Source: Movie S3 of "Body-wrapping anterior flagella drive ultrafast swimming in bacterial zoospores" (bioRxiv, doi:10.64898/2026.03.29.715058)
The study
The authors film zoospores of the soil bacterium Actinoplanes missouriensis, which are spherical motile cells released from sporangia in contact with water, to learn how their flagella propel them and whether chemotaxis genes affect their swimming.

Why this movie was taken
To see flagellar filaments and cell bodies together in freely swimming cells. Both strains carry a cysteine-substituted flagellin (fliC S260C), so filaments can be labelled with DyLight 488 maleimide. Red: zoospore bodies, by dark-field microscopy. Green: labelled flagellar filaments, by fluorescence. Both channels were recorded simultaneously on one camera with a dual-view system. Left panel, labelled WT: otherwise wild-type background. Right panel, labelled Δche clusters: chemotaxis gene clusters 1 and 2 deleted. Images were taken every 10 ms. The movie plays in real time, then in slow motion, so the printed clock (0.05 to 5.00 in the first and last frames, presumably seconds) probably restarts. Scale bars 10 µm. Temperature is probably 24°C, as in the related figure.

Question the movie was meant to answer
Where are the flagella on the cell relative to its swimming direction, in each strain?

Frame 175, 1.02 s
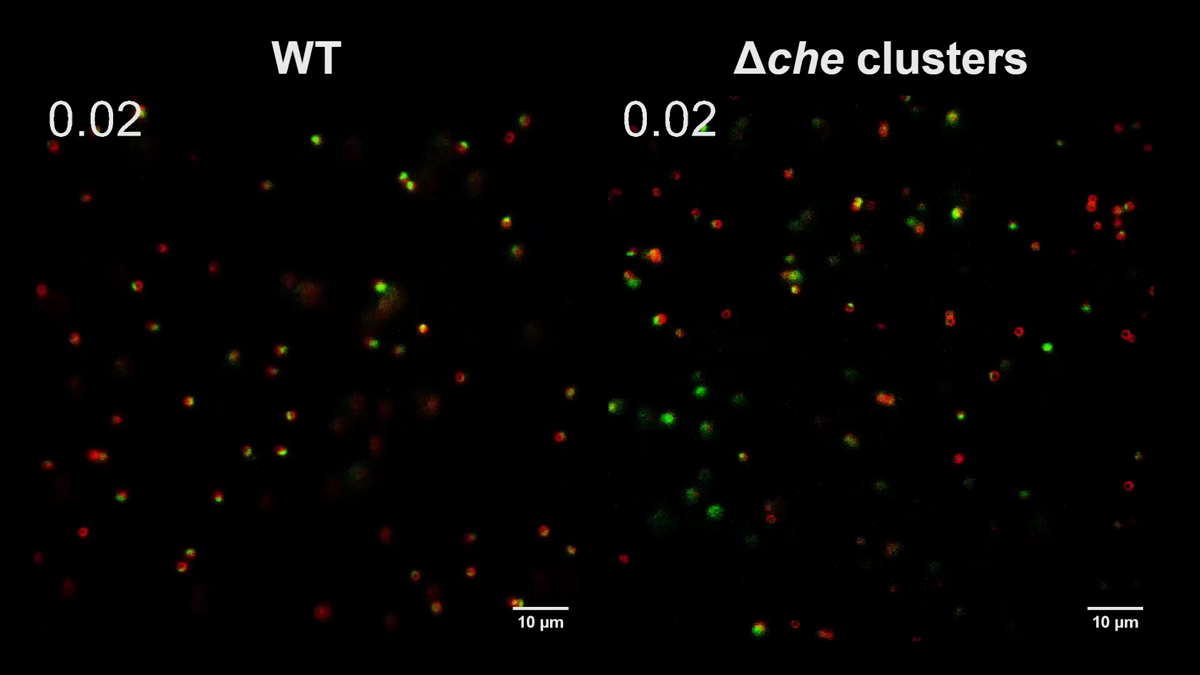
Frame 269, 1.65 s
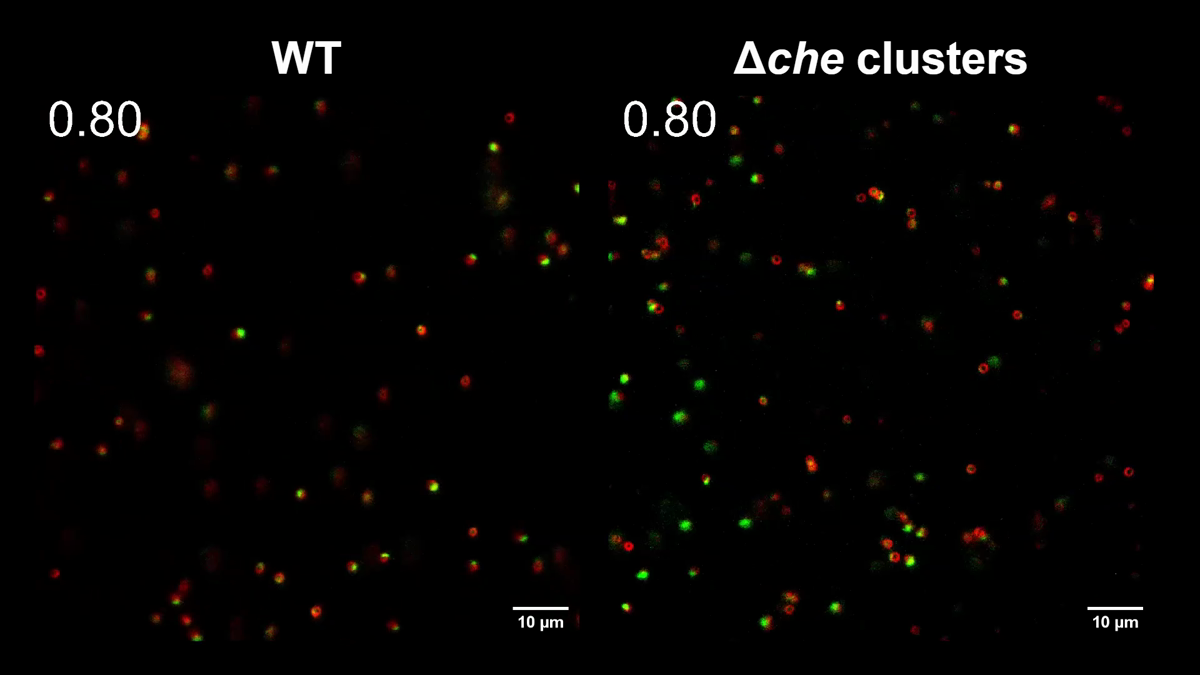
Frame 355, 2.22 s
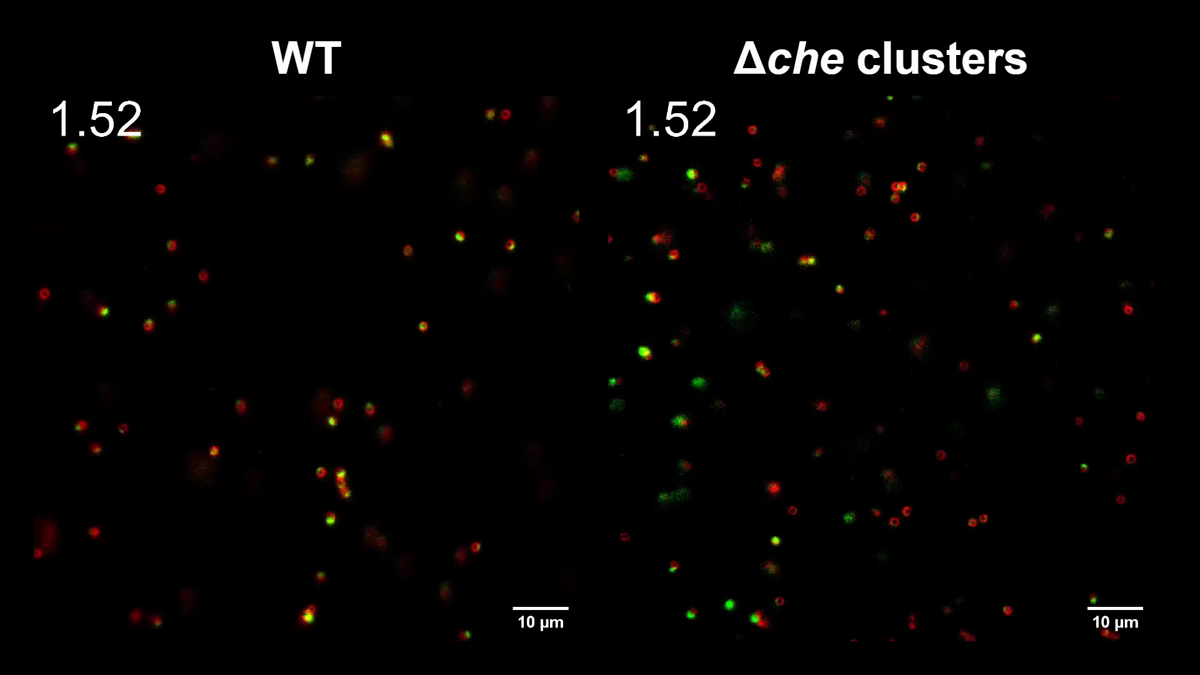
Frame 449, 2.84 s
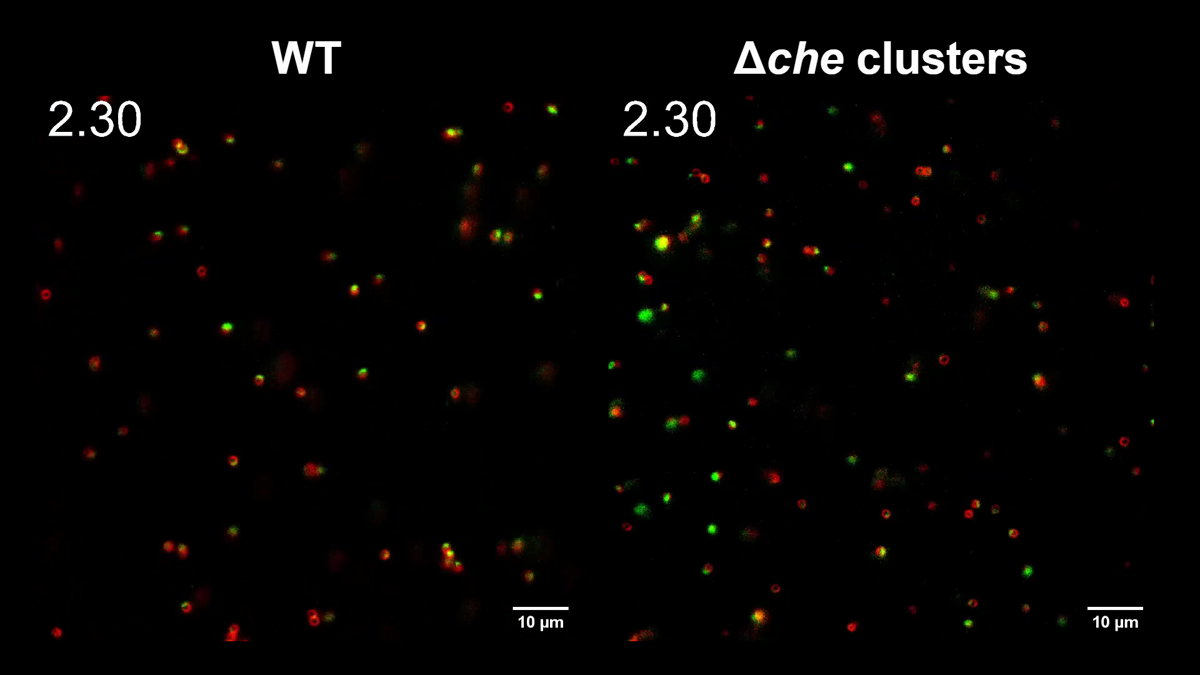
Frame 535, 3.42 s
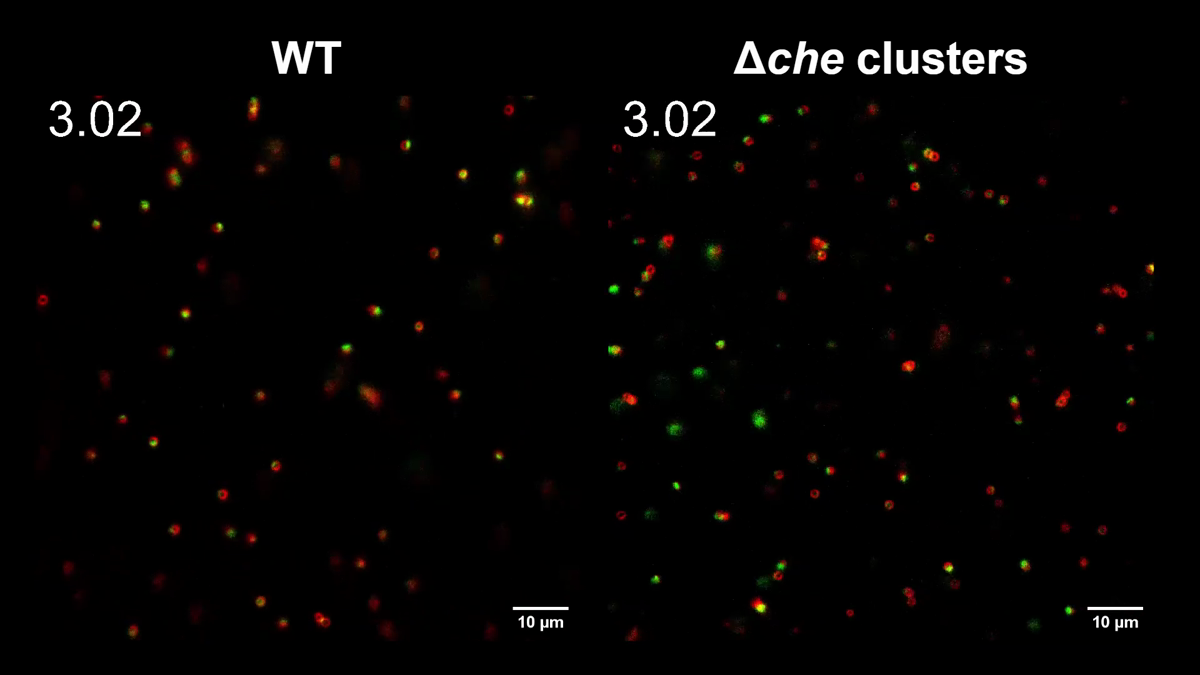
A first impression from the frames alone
Sharp turns keep the tuft in front and persist without che clusters 1 and 2. Seen: after isolated turns above 60° within about 0.15 s, the tuft led again in all 40 readable wild-type cases and in 33 of 35 Δche cases. Turns were similarly frequent in both strains, about one per second of swimming. Inference: the cell swings its flagellated side to a new heading instead of backing up. The turn may come from uneven thrust among filaments, Brownian motion, collisions or residual signalling from the third locus. The two Δche non-returns are too few to interpret.

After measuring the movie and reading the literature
Zoospore turns look Brownian, with or without che
Swimming zoospores had their flagella in front again after 108 of 112 readable sharp turns, and in one crowded movie the wild type and the chemotaxis-deleted mutant turned equally often, at about the rate expected if random thermal rotation of a 1 µm sphere does the turning.

The cause of the turns was not tested directly: no viscosity change, dead cells or 3D tracks were available. What follows separates counts from inference.

Zoospores of Actinoplanes missouriensis swim with the flagellar tuft in front. In Movie S3 the tuft led again after 54 of 56 readable sharp turns in wild type and 54 of 56 in the mutant lacking che clusters 1 and 2; with slower cells included, 78/84 and 80/82. I viewed the exceptions: all but one slow wild-type cell are contacts, crossings, panel edges or defocus. Reversals under about 30 ms would be missed.

Turn rates were 1.78 and 1.84 per second of eligible swimming, a ratio of 0.97 [0.72,1.33]. Straight simulated swimmers gave 0.05 false turns per second.

Thermal rotation is the best explanation. Heading loss from 0.1 to 0.6 s matches a 3D Brownian swimmer at 1.0 rad²/s, close to 1.2-1.4 expected for a bare 1 µm sphere. Turning falls with measured speed, as that simulation also does. With thrust fixed to the body, the tuft must lead after such turns.

Several measurements pull the other way. Swimmers' tufts reorient faster than slow cells' tufts, 2.18 against 1.67 per second in wild type and 2.45 against 1.30 in the mutant, with overlapping intervals. Slow cells move more than passive spheres should, so they are a poor control. The largest turns are somewhat more common than simulated. Tuft and heading angles correlate weakly in wild type. Movie S2 fits in one of four speed bins.

The paper already says that cells resume with flagella forward after turning (Fig. 2a). It does not discuss thermal rotation. It reports more turning in wild type, 0.3 against 0.07 per second, in 500-fold dilute suspension (Fig. 4c), and says the effect is weaker when dense. Movie S3 is dense, so equality there does not refute that. In the dilute Movie S8 I found similar heading loss, .41 and .43 after 0.6 s, but from 7 wild-type tracks, and wild type turned 17-22% more at light smoothing. I could not reproduce or explain the plotted fourfold gap; it stays an open conflict.

Thermal loss of direction in bacteria is known (PMC5435708). What is left is its application to front-propelled spheres and the tuft counts. A viscosity series, and speed-matched heading correlation on raw dilute tracks, would decide.

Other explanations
Active che-dependent turning (the paper's view, Fig. 4): predicts more turning in WT. Rate ratio near 1 in S3, interval up to about 1.3-1.5. The paper says the effect is strongest when dilute, so S3 is a weak test of it. About 10% as main cause in S3.
Active che-independent turning (uneven thrust, residual che-3): equal strains fit; the faster tuft reorientation of swimmers and the fat tail fit; the fall of turning with speed does not favour it. About 20%.
Collisions, wall encounters: a minority; turn rate does not fall with stricter isolation. Wall distance is unknown. About 5% as main cause.
Tracking swaps: 0.05/s against 1.8/s, excluded as main cause, though they do produce several of the exceptions.
Reversals under about 30 ms: below time resolution, cannot be excluded.

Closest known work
PMC5435708 (opened, passages): nearest. States that rotational Brownian motion makes bacteria lose orientation during runs, set by cell size and shape; studied in E. coli. Same mechanism. Left as new: spherical zoospores with front flagella, tuft position counted through turns, and equal turning without che-1/2 in a movie.
PMC7010408 (opened, passages): spherical magnetotactic cocci turn by about 90° in under 5 ms; similar shape, active and far faster turns.
PMC5711944 (listing only): P. putida polar tuft can push, pull or wrap; unlike here.
PMC3329434 (listing only): E. coli tumbles modelled as active rotational diffusion.
Two searches on A. missouriensis listed no swimming-turn analysis.

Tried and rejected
Tracking swaps as the main source of turns. Misregistration as the cause of tuft position. Stop-and-turn or systematic backing (backing cases viewed in checks are overlaps or defocus). Speed as the explanation of the Fig. 4c gap (simulation failed). Slow cells as a clean passive control (they move too much). WT excess of near-180° turns: 21 vs 9 at the loosest gate, 10 vs 8 and 4 vs 3 at stricter ones, not pursued. 2D Brownian model needs about 1.8 rad²/s. Tuft and heading rotate in the same sense in 87% and 92% of turns, but their angles correlate only 0.38 in WT against 0.87 in Δche (39 and 36 turns), unexplained. S2 below 200 µm/s loses heading faster than predicted (trail contamination) and above 300 µm/s slower (selection for straight tracks); only the 200-300 bin fits.

